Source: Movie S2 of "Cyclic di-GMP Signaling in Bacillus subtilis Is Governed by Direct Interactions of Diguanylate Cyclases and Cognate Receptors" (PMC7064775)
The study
The authors use single-molecule fluorescence tracking in live bacteria, together with work on purified proteins, to ask how enzymes that make the second messenger c-di-GMP (diguanylate cyclases) relate to the receptors that respond to it.

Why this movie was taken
It is an example of the raw tracking data for DgcP, a cyclase predicted to be soluble, in wild-type cells (strain NCIB 3610) growing exponentially in minimal medium and held under an agarose pad. DgcP is fused to the yellow fluorescent protein mVenus and expressed from its original gene locus as the only copy. The single greyscale channel shows mVenus fluorescence, excited with a 515 nm laser. Stream acquisition at 15 ms per frame (about 66 frames per second), shown slowed to 10 frames per second. The file has 600 frames. No clock is printed; the length of the white scale bar is not stated.

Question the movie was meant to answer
Where in the cell does DgcP-mVenus signal appear, and how does it behave over time?

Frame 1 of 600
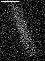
A rod-shaped *Bacillus subtilis* cell, or a short chain of cells, is growing exponentially and carries DgcP-mVenus as its only DgcP, made at native levels. DgcP is a diguanylate cyclase: its GGDEF domains pair to join two GTP molecules into c-di-GMP. In *B. subtilis* the phosphodiesterase PdeH degrades this messenger, and receptors read it out. DgrA bound to c-di-GMP restrains flagellar motility, while the membrane protein YdaK is linked to exopolysaccharide production. DgcP has no predicted membrane segments, so it could roam the cytosol and feed a shared c-di-GMP pool, or dock at membrane sites and supply particular receptors locally. Tracking can separate these cases, because free molecules move far between 15 ms exposures and bound ones stay put.

At the start, DgcP-mVenus fills an elongated, slanting band only modestly above background, as expected for a scarce enzyme spread through the cell. No focus clearly dominates at a pole, midcell or the envelope, and the small bright grains cannot be told from noise, since similar ones lie outside the cell. The haze probably combines many still-unbleached, fast-moving molecules with some autofluorescence. One exposure cannot show whether any molecule is bound; that needs a spot persisting in place over successive frames.

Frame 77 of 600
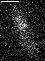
DgcP-mVenus alternates between roaming and brief holds, and its preferred stopping place in these 1.1 s is midlength. A compact spot stays there for about 0.1 s, slides about half a scale bar into one half of the cell and is replaced at midlength by another that stays about 75 ms. Signal near the outer pole of that half lasts only a few exposures, partly while midlength is lit, so at least two fluorescent molecules are probably present. After mostly haze and one more polar visit, a third midlength spot appears for about three exposures and loosens into a wide patch just off the middle.

A freely diffusing enzyme would probably smear within 15 ms, so the compact spots fit DgcP slowed for several exposures, perhaps by a membrane partner, and the wide patches fit mobile or overlapping molecules. The haze is brighter in the half with most visits and falls off at midlength, so a septum may separate two cells here. Blinking or focus changes could also start and end a visit. No lasting polar or midcell assembly has formed.

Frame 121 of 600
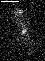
DgcP-mVenus now gives its first clear long stop: a dim concentration stays near the middle of the brighter half for about 0.4 s, drifting less than about a tenth of a scale bar. This is far longer than a freely roaming enzyme would remain, so it fits a slowed DgcP, perhaps docked at the membrane facing toward or away from the objective, although successive molecules at one site would look alike. Other signal flickers through the rest of the cell meanwhile.

The site then weakens over roughly 0.15 s, while brighter, mobile signal spreads from it toward that half's outer pole and back toward midlength. About 0.1 s before the end of this interval, a compact spot settles at midlength and stays, close to where earlier spots stopped, as a weak second concentration appears near the outer pole.

The return to midlength supports a real preference there. In other work YdaK forms static membrane clusters mainly at septa and poles, and DgcP arrests at the membrane for several hundred milliseconds (PMC5422440), so partner binding is plausible but not shown here.

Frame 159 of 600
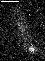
DgcP-mVenus stays at midlength for most of this 0.57 s, the strongest evidence so far for a favoured stopping place. The compact midlength spot keeps its position for about 0.2 s more, making roughly 0.3 s in all. During this stay a second, mobile signal runs from midlength to the outer pole of the brighter half and back in about 0.12 s, showing slowed and mobile DgcP side by side in the same half. A concentration then sits near one flank, about a quarter of a scale bar from the first site, for roughly 0.15 s, before signal returns to the original spot for a few exposures.

The repeated returns fit DgcP binding and releasing at neighbouring membrane contacts, perhaps at a septum, although fresh molecules could occupy each site in turn.

As midlength dims, DgcP appears near the opposite outer pole while the midlength spot is still visible, so at least two fluorescent molecules are present. It stays there about 75 ms, vanishes for a few exposures and is bright again at the end. This gap fits blinking, a short excursion or a second arrival better than one continuous hold.

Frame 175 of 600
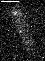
DgcP lingers near the outer pole only intermittently, while a weaker concentration persists at midlength. Over 0.24 s, the polar spot lasts two exposures, disappears, then rebuilds and stays three exposures, bright and tight, about a sixth of a scale bar nearer the tip. It is almost gone one exposure later.

The gap and shift weaken a reading of one polar molecule held in place; they fit a molecule moving within the pole, blinking, or a second one arriving. The abrupt loss could be unbinding followed by fast diffusion, or mVenus bleaching.

Meanwhile a dimmer signal stays at midlength toward one flank throughout, too steady in place to be noise. It fits another DgcP slowed there, perhaps at a membrane contact. In the brighter half, DgcP also concentrates briefly between midlength and the outer pole and then near that pole. The two end signals need not be one molecule crossing the cell, because a septum may lie between them and several molecules are fluorescent. Neither pole retains DgcP as a stable cluster.

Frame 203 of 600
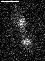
DgcP ends its stay at midlength and spreads out, then gathers in both halves of the cell at once, over 0.42 s. Near the brighter half's outer pole, the signal lasts one more exposure, spreads inward and flashes again nearer the tip, as a pole-confined mobile molecule might. The dimmer midlength concentration outlasts it by some exposures and then disappears, after about 0.4 s near one flank. This fits unbinding or bleaching of a slowed molecule.

The enzyme next gives only haze for about 0.2 s. A brief compact signal then appears in the brighter half, and DgcP collects near the middle of the other half, brightening over four exposures in nearly the same place. At the end, a ragged patch accompanies it on each side of midlength, so at least two fluorescent molecules are probably present.

The patch that stays put for several exposures fits loosely slowed DgcP; the other, newly returned, could be mobile. If a septum divides the chain, each patch lies in its own cell. Stable clustering remains unsupported.

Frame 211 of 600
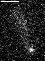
DgcP-mVenus disperses from both halves of the cell and then gathers tightly near one pole, all within 0.12 s. The patch in the polar half breaks up first, while the other persists about one exposure longer. The enzyme then gives mainly haze along the band, which fits mobile or loosely held molecules rather than firmly docked clusters.

A compact, bright concentration next appears abruptly near the pole, beyond the former patch in that half, and stays in nearly the same place in the following exposure. A freely diffusing enzyme would probably have smeared or moved on, so this fits a slowed molecule, or a few, perhaps bound to a membrane partner. Polar confinement could also limit movement, and two exposures are too short a dwell to exclude it. The molecule may have come from the dispersed patch, but recovery from blinking or return into focus is equally possible. The other half keeps only faint, spread-out signal.

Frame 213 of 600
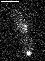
DgcP is not continuously held at this pole: the concentration seen there dissolves and another forms closer to the cell's tip, all in 30 ms. One exposure after the bright polar spot, only a weak, diffuse patch remains. In the next, DgcP-mVenus reappears as a compact spot, as bright as any so far and shifted by roughly a quarter of the scale bar. This weakens my reading of one docked molecule, since its stay at the first position covered only two exposures. A single molecule could have let go, moved within the pole and slowed again, perhaps at another membrane contact; blinking or the arrival of a second molecule fits equally well. The new spot is only about a quarter brighter than the last and matches an earlier spot near this pole, so its brightness gives no sign of two labelled subunits in a dimer, the form GGDEF enzymes need for catalysis.

At the same time, a broader, ragged patch appears near midlength along one flank, so at least two fluorescent molecules are probably present, one more mobile or out of focus.

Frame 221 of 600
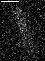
DgcP's tight hold at the pole is again short: the bright spot lasts one more exposure in nearly the same place and leaves only a faint trace, then nothing, over the next two. The enzyme then gives only faint haze along the cell for the rest of this 0.12 s interval. A slowed molecule that loosens and then diffuses freely would behave this way, because its light would be smeared into the haze. Bleaching or blinking of mVenus is equally plausible, since no comparable spot appears elsewhere. The loss without a clear half-bright stage is what a single fluorophore would give, though a fast departure would look the same.

The midlength patch broadens and fades over the same few exposures, consistent with a mobile molecule. A weak concentration returns there briefly, barely above the noise. Fluorescent DgcP therefore visits the pole without building a lasting cluster there.

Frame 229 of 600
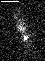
A DgcP-mVenus molecule now probably slows near one pole, comes loose and slows again farther in. This is the clearest sequence so far for switching between held and mobile states within a single visit. Over 0.12 s, a faint speck near the pole is followed by a bright, compact spot that stays within about a tenth of a scale bar for three exposures. It then smears across the cell's width, is compact and bright again about a quarter of a scale bar farther inward one exposure later, loosens, and tightens just off midlength. In all it moves about half a scale bar inward.

The smear fits fast diffusion during one exposure, and the recovered brightness fits renewed slowing, perhaps at a membrane contact. The signal is visible in every exposure, so one continuous track is likely, although replacement by another molecule remains possible.

Meanwhile, a broader patch appears in the other half and then lies closer to midlength, so at least two fluorescent molecules are probably present. The pole again retains no cluster.

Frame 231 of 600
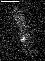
DgcP-mVenus lingers just off midlength for about 30 ms but is not fixed there, which suggests it is moving slowly or hopping between brief contacts. The tight spot of the last note loosens after one exposure into a wide, ragged patch across the cell's width. One exposure later it is compact again, though dimmer, and displaced toward one flank by roughly a seventh of the scale bar. A freely diffusing enzyme would probably have travelled farther. The return to a compact spot therefore fits a second slowing, perhaps at a membrane contact, but the flank position does not prove docking. A second molecule blinking on nearby would look the same.

Meanwhile, the signal on the other side of midlength narrows slightly, then disappears within one exposure, leaving faint haze spread through that half. Fast diffusion would smear its light this way, and bleaching or blinking is equally plausible. The two signals behave differently, consistent with separate molecules in different mobility states.

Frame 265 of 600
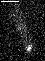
DgcP makes a long tour of one half of the cell, then is held near the opposite pole, over 0.51 s. The spot just off midlength lasts one more exposure. In the other half, DgcP-mVenus then brightens and moves to the outer pole within about 75 ms, hugs it for a few exposures, and wanders back inward, sometimes as a compact spot and sometimes as a broad patch. The visit lasts about 0.25 s. The back-and-forth fits mobile enzyme confined in that half and slowing briefly; two separated signals in at least one exposure show that more than one molecule contributes.

After roughly 0.15 s of haze, broken by one flash near midlength, a bright spot appears near the other pole and stays close to one place for five exposures, about 75 ms. Its position shifts by less than about a fifth of a scale bar, which fits a slowed DgcP, perhaps at a membrane contact or loosely trapped in the pole. It could have diffused there unseen in the haze of its own half, recovered from blinking or returned into focus, so it need not be the molecule seen in the first half.

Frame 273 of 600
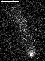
DgcP ends one visit to this pole and begins another, with mobile enzyme separating the two, all within 0.12 s. The concentration near the pole is next seen equally bright and compact, but about a quarter of a scale bar farther from the tip, and stays there for two exposures. The molecule probably slowed at one site, moved and slowed again, unless a second molecule replaced it, so it was not firmly docked. DgcP-mVenus then spreads into a weak patch across the cell's width and fades into haze, consistent with fast diffusion, bleaching or blinking.

After a few exposures of haze, a faint patch forms near the tip and sharpens there into a bright core with a dim surround, beyond both earlier sites. This order fits a mobile DgcP entering the pole and slowing, perhaps at a membrane contact, although movement into focus would look similar. Repeated visits could reflect affinity for the pole or simply diffusion into a dead end. The rest of the cell keeps only spread-out signal.

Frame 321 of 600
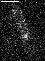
DgcP gives its longest and steadiest polar hold so far, then returns to short visits, over 0.72 s. The concentration at the tip stays bright and compact for five more exposures, within about a tenth of a scale bar, then fades over a few more, for a stay of about 0.1 s. This fits a slowed DgcP, perhaps bound at the polar membrane, though the narrow tip also limits movement. Signal then flashes slightly inward and, one exposure later, in the opposite outer pole, where it shifts about for some 75 ms. That is probably a separate molecule.

After mostly haze for nearly 0.25 s, DgcP again settles near the first pole for five exposures, about 75 ms, creeping toward the tip by a fifth of a scale bar. It is lost within one exposure, as expected from bleaching, blinking or release into fast diffusion. Two shorter signals follow farther inward, the last close to midlength. Both visits near this pole end, so no stable cluster forms, but their multi-exposure dwells support slowing there beyond chance passage, without identifying what slows the enzyme.

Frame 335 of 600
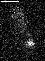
DgcP-mVenus is held on one side of midlength, then on the other, and finally in the middle of the first half, all within 0.21 s. The first spot stays about 60 ms, edging toward midlength by a tenth of a scale bar, and gives way to haze. About 45 ms later, a broader signal appears just across midlength, in the brighter half, and stays about 75 ms with one dim exposure. As it fades, a diffuse patch is already visible about one scale bar away in the dimmer half, and it tightens in place over the next exposures.

The last two signals overlap in time, so they are probably separate molecules rather than one crossing the cell. The first move across midlength could be one molecule, but would need an open passage there, and a septum may block it. The final patch forms well inward of the polar sites, and its order of diffuse then bright fits mobile DgcP slowing or coming into focus. Along one flank near the opposite outer pole, a dim signal recurs for roughly 0.2 s, steadier than noise but too weak to call docking.

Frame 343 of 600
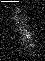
DgcP stays visible in the dimmer half longer than in most earlier visits but wanders, which suggests a loosely slowed enzyme rather than a firmly docked one. Its concentration near the middle of that half remains bright for one more exposure, then loosens and lies about a third of a scale bar inward. It moves part-way back, holds there for about three exposures, and then jumps again toward midlength, where DgcP-mVenus remains as a weaker, ragged patch. It is seen in every exposure of this 0.12 s, so a single track is plausible. This back-and-forth fits random motion with brief contacts, not directed transport. One molecule could explain the sequence, but overlapping molecules or blinking could too.

Meanwhile, DgcP forms a broad patch near the opposite end for a few exposures, then returns to haze. Both ends are occupied at once, so at least two fluorescent molecules are probably present. The patch may be a mobile molecule passing through the outer pole or moving into focus.

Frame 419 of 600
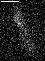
DgcP-mVenus makes a series of short holds in each half, then falls almost entirely into the mobile state, over 1.14 s. After leaving its loose patch off midlength, it appears for two or three exposures near the brighter half's outer pole and then just on the dimmer side of midlength. It next holds near the middle of the dimmer half for five exposures, about 75 ms. As that ends, signal sits at the opposite outer pole for three exposures, overlapping in time, so at least two fluorescent molecules are present.

A broad patch in the brighter half follows. DgcP then settles in the dimmer half for about 0.12 s, staying in one place for five exposures before moving about a third of a scale bar toward the pole. This fits a slowed molecule that loosens and moves on.

No compact spot is seen for the next 0.4 s, when DgcP gives only weak, shifting haze. A patch with a brighter core finally returns in the brighter half. The quiet spell shows how few molecules are bright at once, while the return shows that bleaching has not exhausted fluorescent DgcP.

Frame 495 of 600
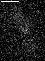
DgcP moves repeatedly between the poles and midlength and ends with a long, loose stay beside midlength, over 1.14 s. The patch in the brighter half reaches its outer pole within about four exposures and is lost. A spot then holds just on the brighter side of midlength for about 75 ms while another appears in the other half. That second signal moves to midlength and hovers on its near side for about 0.12 s. DgcP next lingers near the dimmer half's pole for roughly 0.1 s, and signal soon afterward appears nearer midlength, then at the opposite outer pole.

From then on, DgcP-mVenus stays just on the dimmer side of midlength for most of about 0.24 s, wandering by about a third of a scale bar before fading to haze. This fits slowed enzyme with loose or repeated contacts rather than fixed docking, or several molecules in turn.

Signals on the two sides usually stay on their own side, as a septum would require. Weak affinity for membrane there is therefore possible, though a septum also acts as a dead end. The dimmer haze probably reflects mVenus bleaching.

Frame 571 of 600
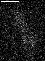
DgcP-mVenus is mainly in the mobile state over this 1.14 s, with only a few short gatherings. One bright flash near midlength lasts a single exposure, and then only haze is seen for about 0.4 s. In the dimmer half, signal next runs from the middle toward the pole in three exposures, about half a scale bar in 30 ms, as a fast-moving molecule might.

In the brighter half, DgcP then appears between the middle and the outer pole and moves to midlength over about 90 ms, stepwise and in every exposure, so one track is likely. It vanishes on reaching midlength instead of continuing into the other half, consistent with a barrier there, although bleaching or blinking at that moment would look the same. After about 0.15 s of haze, a bright, ragged concentration stays in the brighter half, off midlength, for six exposures, about 90 ms. Its shape and small shifts suggest slowed but not fixed enzyme.

Only a loose, weak patch remains in the dimmer half at the end. Bright visits are now sparser than earlier, probably because bleaching leaves fewer fluorescent molecules.

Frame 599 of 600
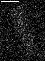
DgcP-mVenus makes one last stop at midlength, then spends the rest of these 0.42 s in the mobile state. A loose group just on the brighter side of midlength tightens into a bright concentration there for one exposure. One exposure later it is an elongated patch about 0.4 scale bar farther into that half, and it is then gone. A move this large in 15 ms fits a briefly slowed molecule released into fast diffusion, although a second molecule appearing is possible. For the final 0.36 s, the enzyme gives only faint haze along the cell.

Across the movie, DgcP alternates between roaming and holds that range from a few exposures to about 0.4 s, most often at midlength and near the poles, and no cluster lasts. That suits a soluble cyclase that may contact membrane partners transiently, but only quantified tracks from many cells could establish such binding. The cell's fluorescence has fallen to about 40% of its starting level, probably through mVenus bleaching rather than loss of enzyme.

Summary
DgcP is a diguanylate cyclase that joins two GTP molecules into c-di-GMP, which receptors such as DgrA and YdaK read out. Over the recording (600 distinct exposures, 9 s), DgcP-mVenus alternated between a spread-out state and local holds. At the start it formed a faint haze along the cell or short chain. Its longest holds came early: about 0.4 s near the middle of the brighter half (around frames 75–104, 1.1–1.6 s), about 0.3 s at midlength (113–135, 1.7–2.0 s) and a dimmer stay of about 0.4 s at one flank of midlength (156–185, 2.3–2.8 s). Around frames 210–231 (3.1–3.5 s), compact spots near one pole and off midlength shifted every few exposures. A spot stayed at one tip for about 0.1 s (273–280, 4.1–4.2 s), and a wandering one beside midlength for about 0.24 s (475–490, 7.1–7.4 s). By frame 599, weak haze dominated and fluorescence was about 40% of its starting level, probably through bleaching. Fast diffusion interrupted by short contacts would explain this, but blinking and focus changes also contribute.

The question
The movie answers this partly. DgcP-mVenus appears throughout the cell as haze and as transient concentrations near both poles, around midlength and sometimes toward a flank. Broad or ragged patches (frame 203) fit mobile or overlapping molecules. Compact signals that stay put (frames 121, 276) fit slowed ones, and several stay longer than shuffling the exposures in time would produce. None persists as a stable cluster, whereas membrane-integral DgcK in the companion movie keeps foci bright enough to dominate its time average. This suits a mostly mobile, soluble enzyme with slow phases from tens of milliseconds to about 0.4 s, as in earlier, slower imaging where DgcP arrested at the membrane for several hundred milliseconds (PMC5422440). This movie alone does not show that DgcP binds the membrane or a receptor, and one noisy cell gives neither diffusion constants nor bound fractions.

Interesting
DgcP may hop between nearby contacts within one visit: in frames 223–231 one gap-free signal holds near a pole, smears, then tightens farther in. This could let one cyclase serve several receptors. Confidence is low to moderate, because a second molecule could replace the first. Comparison with free mVenus and with strains lacking candidate partners such as YdaK would test it.

DgcP stops most often at midlength, where YdaK might also be: in other work it clusters at septa and poles (PMC5422440). Confidence in a real midlength preference is moderate, but low for its cause. Heat maps from many cells with membrane, FtsZ and YdaK markers, compared with simulated diffusion, would decide.

A septum may already divide this chain at midlength: the haze steps down there, by about a quarter, and few bright signals cross. If so, signals in the two halves belong to different cells, each with its own DgcP. Confidence is low to moderate, since the step fades late in the recording. A membrane stain, or bleaching one half and watching for loss in the other, would test it.

